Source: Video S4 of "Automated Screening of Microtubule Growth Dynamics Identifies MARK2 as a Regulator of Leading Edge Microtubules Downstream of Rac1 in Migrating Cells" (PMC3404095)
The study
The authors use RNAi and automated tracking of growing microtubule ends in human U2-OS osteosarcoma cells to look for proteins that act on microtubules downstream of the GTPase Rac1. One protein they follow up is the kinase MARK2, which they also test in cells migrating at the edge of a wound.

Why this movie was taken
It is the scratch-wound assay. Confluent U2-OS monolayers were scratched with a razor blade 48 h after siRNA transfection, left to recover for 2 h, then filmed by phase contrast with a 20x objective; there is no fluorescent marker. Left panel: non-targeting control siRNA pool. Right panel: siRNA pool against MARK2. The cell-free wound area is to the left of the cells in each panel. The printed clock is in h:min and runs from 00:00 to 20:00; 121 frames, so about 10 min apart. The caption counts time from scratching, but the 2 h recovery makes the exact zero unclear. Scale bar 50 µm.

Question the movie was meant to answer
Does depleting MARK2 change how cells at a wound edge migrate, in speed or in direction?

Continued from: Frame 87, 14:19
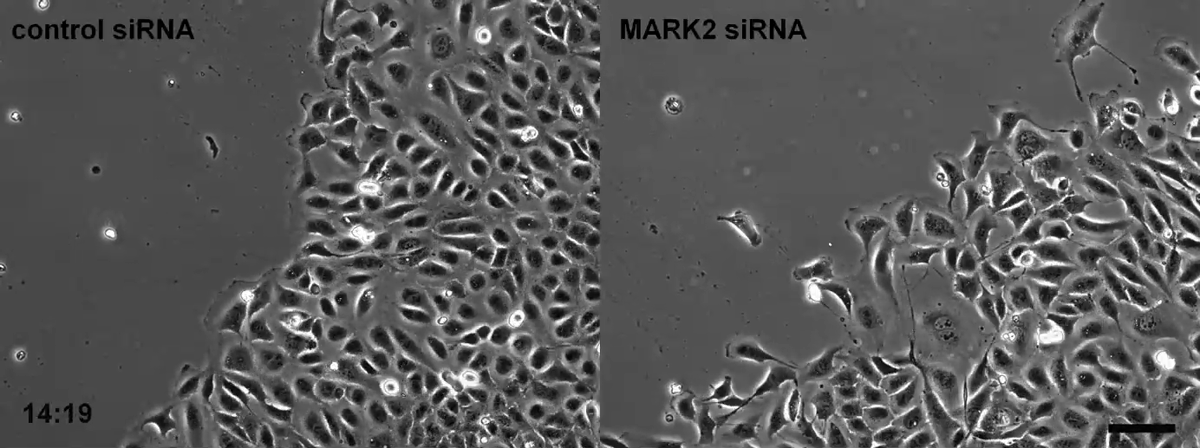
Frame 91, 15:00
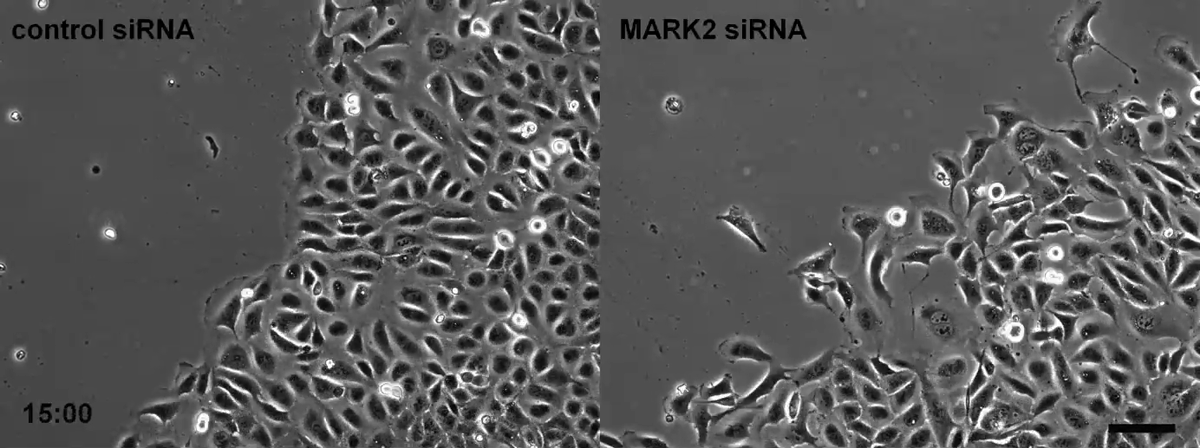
Mitosis still reshapes both fronts faster than crawling does. The MARK2-depleted follower that looked two-lobed at 14:09 has indeed divided: its bright body resolves by about 14:39 into two flattening daughters still at the border. Nearby, a stretched depleted cell contracts from 14:39 and is a ball by 15:00, and another at the edge rounds within the last ten minutes. Both are probably entering mitosis, again showing that strong contraction and detachment remain possible. A control edge cell rounds by 14:39 and is two-lobed by 15:00, a comparable pace.

Among interphase depleted cells, the lower-edge crawler continues its step: its tip gains about 5 µm while its tail shortens by roughly 15 µm, which supports variable rather than absent rear release. The uppermost cell still keeps both tails planted. The isolated cell merely lengthens along its slanted axis, so it has regained some polarity without net travel.

The control front hardly advances but remains continuous, so the contrast is still in cohesion and persistence, not clearly speed.

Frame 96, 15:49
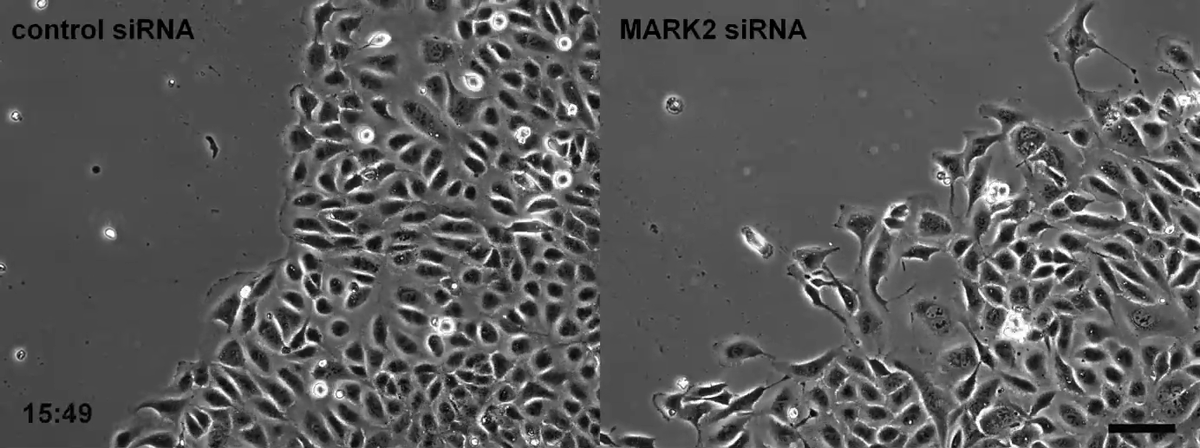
The isolated MARK2-depleted cell loses its front-rear axis again. It narrows and brightens by 15:19, then retracts its wound-facing tip by about 20 µm and contracts into an oval nearer the sheet by 15:30-15:39, its body losing roughly 13 µm while its rear foot stays planted. By 15:49 it is starting to lengthen again. Mitotic entry is possible, but the same cell contracted at 11:19 and 12:49 and then respread without dividing, so another failure of adhesion at its front is more likely. Neighbours are therefore not what holds it back: even with open substrate all around, it does not keep a direction.

The depleted edge cell that rounded before 15:00 was mitotic: it is two-lobed by 15:30 and its daughters begin to flatten by 15:49. Others behind it cleave and respread within about 20-30 minutes, as control cells do. One bright depleted cell stays rounded, becoming irregular, so it may be delayed or dying.

The uppermost depleted cell still keeps both tails planted, and the lower-edge crawler gains only about 5 µm. Both fronts gain only 3-4 µm, the control as a continuous sheet, so over this interval the difference is one of persistence.

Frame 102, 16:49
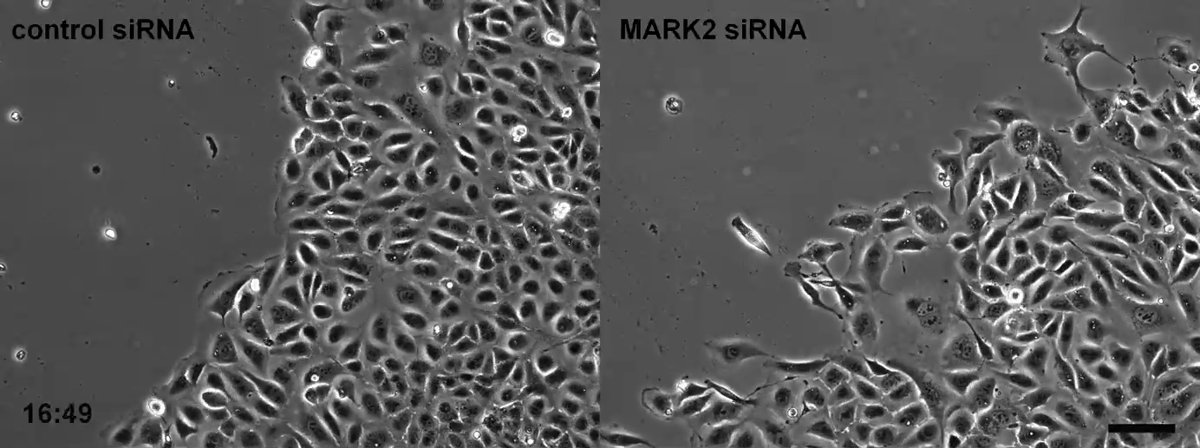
The isolated MARK2-depleted cell rebuilds its front-rear axis without dividing. From 15:49 its oval body stretches into a slender spindle, one tip toward the wound and the other toward the sheet, while the body shifts less than 10 µm. This favours failed adhesion over mitosis for its contraction at 15:30: it repeatedly polarises but probably cannot grip long enough to move.

Other depleted edge cells do better. A T-shaped cell frees its stem, turns along the border and pushes its leading end roughly 10 µm into the wound, while the long cell behind it draws in its tail and shortens without rounding, more evidence that interphase rear release is variable rather than lost. The lower-edge crawler's tip gains perhaps 5-10 µm. The uppermost cell widens but stays tethered. Bright bodies behind the border flatten by about 16:09-16:30, making death less likely for the one I flagged.

The control front gains about 4 µm and the depleted front about 3 µm. Division at the control edge may be holding it back: one cell there rounds by 16:09, cleaves by 16:30 and respreads by 16:49. Over this hour advance hardly separates the sheets.

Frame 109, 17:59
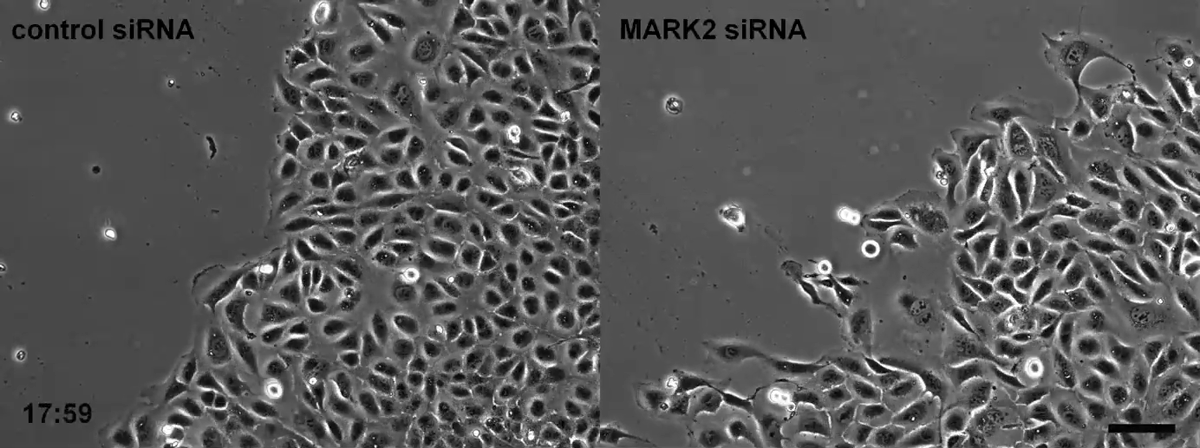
Mitotic rounding now strips much of the MARK2-depleted leading edge of its grip. Four cells at or near the border become balls between about 17:09 and 17:39, and the stretch of border they leave falls back by roughly 20 µm. Two are two-lobed by 17:49-17:59, and so dividing: the T-shaped cell that had just pushed into the wound, and one lower down. The long cell that lay behind the T-shaped cell and a cell in the follower cluster remain round. The long cell has been a ball for about 40 minutes, too briefly to call arrest; its shortening at 16:49 may have been premitotic and is weaker evidence of interphase release.

The isolated cell holds its spindle until about 17:19, then pulls its rear into its wound-facing end and contracts. Its body shifts some 20 µm outward and its front gains up to about 10 µm, so rear release works and gives it a real step, but it ends poorly spread. The uppermost cell withdraws a wound-side spike, yet both tails stay planted.

Control cells also divide, but their front gains about 5 µm on average, 6-9 µm along its middle and lower parts, still continuous, with a lamella broadening at the lower bulge. Steadier advance is now clearer, though asynchronous division and packing could contribute.

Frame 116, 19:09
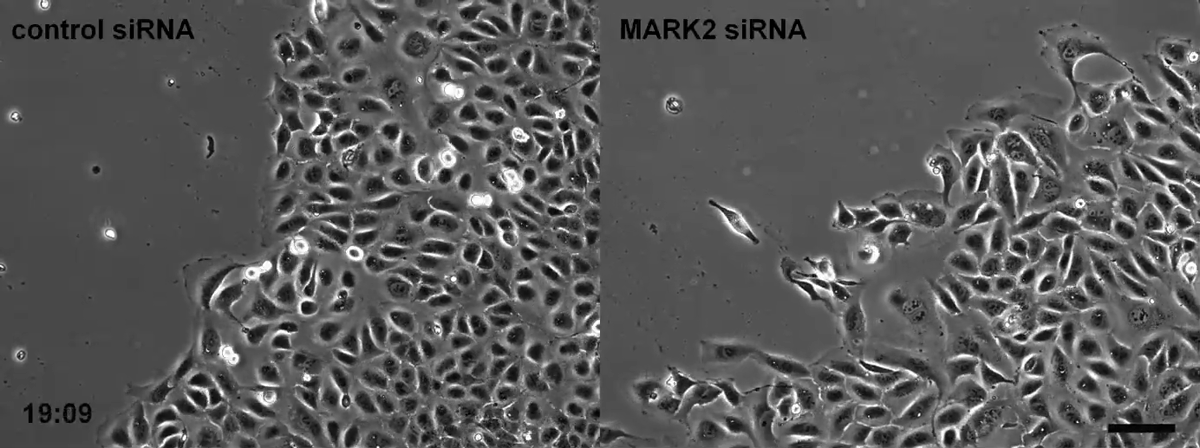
Mitosis now passes the cost of lost traction back and forth between the sheets. In the MARK2-depleted sheet, most of the edge balls seen at 17:59 complete division, and their daughters flatten within about 20-40 minutes, one pair re-forming the front beside the open gap and recovering roughly the 20 µm lost there. The exception is a ball just below that pair: round since about 17:19, it lengthens only at 18:29 as if to cleave, turns irregular by 18:39, then partly flattens by 19:09 without clearly separating into two. Delayed division, failed cytokinesis or damage are all possible, and one cell cannot establish a mitotic defect.

Control cells meanwhile enter mitosis in a cluster. One rounds at 18:19, is two-lobed at 18:49 and respreads by 19:09; another stays round for about 30 minutes.

The isolated depleted cell again stretches from an oval into a spindle, extending both ends with almost no body displacement, so it regains an axis without committing to one front. The uppermost depleted cell still has both tails planted. The control front gains about 6 µm on average despite its divisions, most at the upper edge and lower bulge and 3-4 µm in the middle.

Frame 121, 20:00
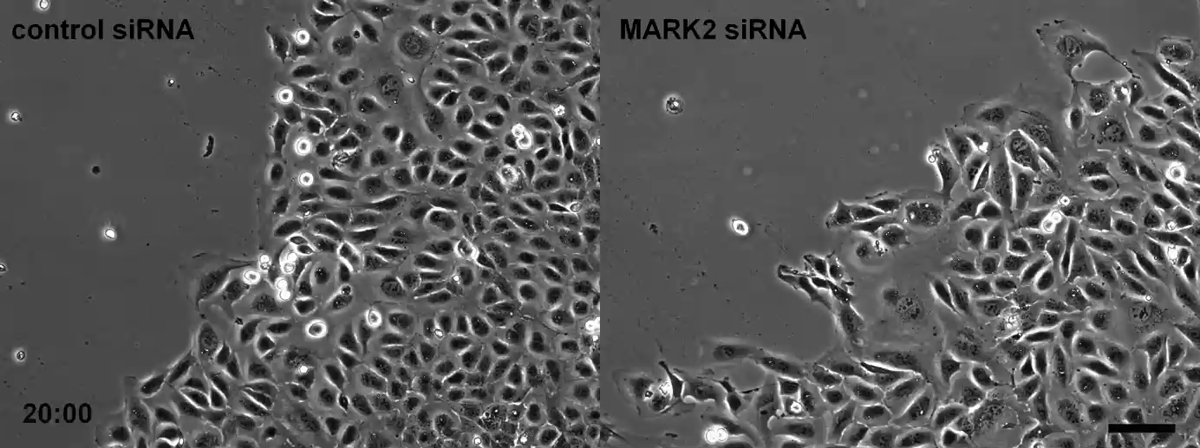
The recording ends with mitosis again loosening a front, this time mainly the control one. Several control edge cells retract and round from about 19:39, leaving four balls along the upper border by 20:00. In the lower bulge, one cell cleaves by 19:30 and others are two-lobed by 20:00. Neither front gains more than a few micrometres, so division costs traction with or without MARK2.

The isolated MARK2-depleted cell holds its spindle through 19:49, then pulls in both ends and is a compact ball by 20:00. Mitotic entry or another adhesion failure would fit. The irregular depleted cell flattens by about 19:30 as apparently one broad cell with a granular bright cluster beside it, so failed cleavage or loss of one daughter is possible. Another depleted cell goes from ball to two-lobed in about 30 minutes. The uppermost cell's tails stay planted.

Across 20 h, depletion spares protrusion and most division, but the depleted front ends about half as far from its start as the control front. Its cells keep crawling, so unstable direction and poor persistence, perhaps from altered microtubule-adhesion coupling, fit better than a loss of motility; looser packing remains a confounder.

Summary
At a fresh wound edge, cells normally protrude, grip, contract and release their rears, while microtubules are thought to stabilise the direction. This unlabelled movie shows only the resulting shapes and movements.

At 00:00 both sheets have ragged edges, and the MARK2-depleted cells are already looser, about 23 against 34 nuclei per 10,000 µm². Both fronts gain about 13 µm by 02:30; then they diverge. The control front moves outward as a continuous sheet, with many middle-edge cells aligned toward the wound at 11:49. The depleted cells become branched and long-tailed by 08:19, and their front advances in patches, leaving concave bays. One tip cell separates by 11:00, briefly regains contact and leaves again by 12:39, then travels little.

Both sheets keep dividing. Most divisions I could time took about 20-40 minutes from rounding to cleavage, and each cost its cell traction. By 20:00, rounded cells line part of the control edge, while the depleted border remains scattered and irregular.

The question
Yes in this field, more in direction than in speed. Averaged along the edge, the control front gains about 120 µm (95-140 in different stretches) and the depleted front about 60 µm (40-80). Tracked cells within 80 µm of the edge crawl at similar speeds, about 6.4 µm/h in control and 5.5 after depletion, and show no deficit in the first 5 h. Their outward component differs far more, about 4.2 against 1.7 µm/h, and their paths are less straight. Depletion therefore mainly impairs directed, persistent migration, without stopping protrusion or most division. This agrees with MARK2-knockout HT1080 cells, which orient their Golgi poorly and close wounds late (PMC12058119). One field per condition, different edge angles, and crowding that could push control cells outward prevent a firm attribution to MARK2; replicate fields at matched density, with rescue, would settle it.

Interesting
First, the uppermost depleted cell keeps a tail attached at nearly the same place from 11:49 to 20:00. I am confident of the attachment, less so of a MARK2 effect, because other depleted cells release. Slow adhesion turnover could be tested by imaging paxillin and microtubules, with siRNA-resistant MARK2 rescue.

Second, the isolated depleted cell repeatedly spreads and contracts (11:19, 12:49, 15:39, 17:59, 20:00), yet ends only about 20 µm from its 11:19 position. Its poor travel is clear, but the cause could be weak adhesion, unstable polarity or poor health. Sparse-plated control, depleted and rescued cells could be tracked on different fibronectin densities, with a viability marker.

Third, two depleted cells round up for an hour or more (from 11:39 and 17:19) and respread as apparently single broad cells, which could feed the large flat cells that seem commoner in the depleted sheet. A control cell does much the same from 04:00 to 06:50, so this is not clearly a MARK2 effect. I hold it with low confidence; DNA-content measurement and histone-labelled lineage tracking at matched density would test it.

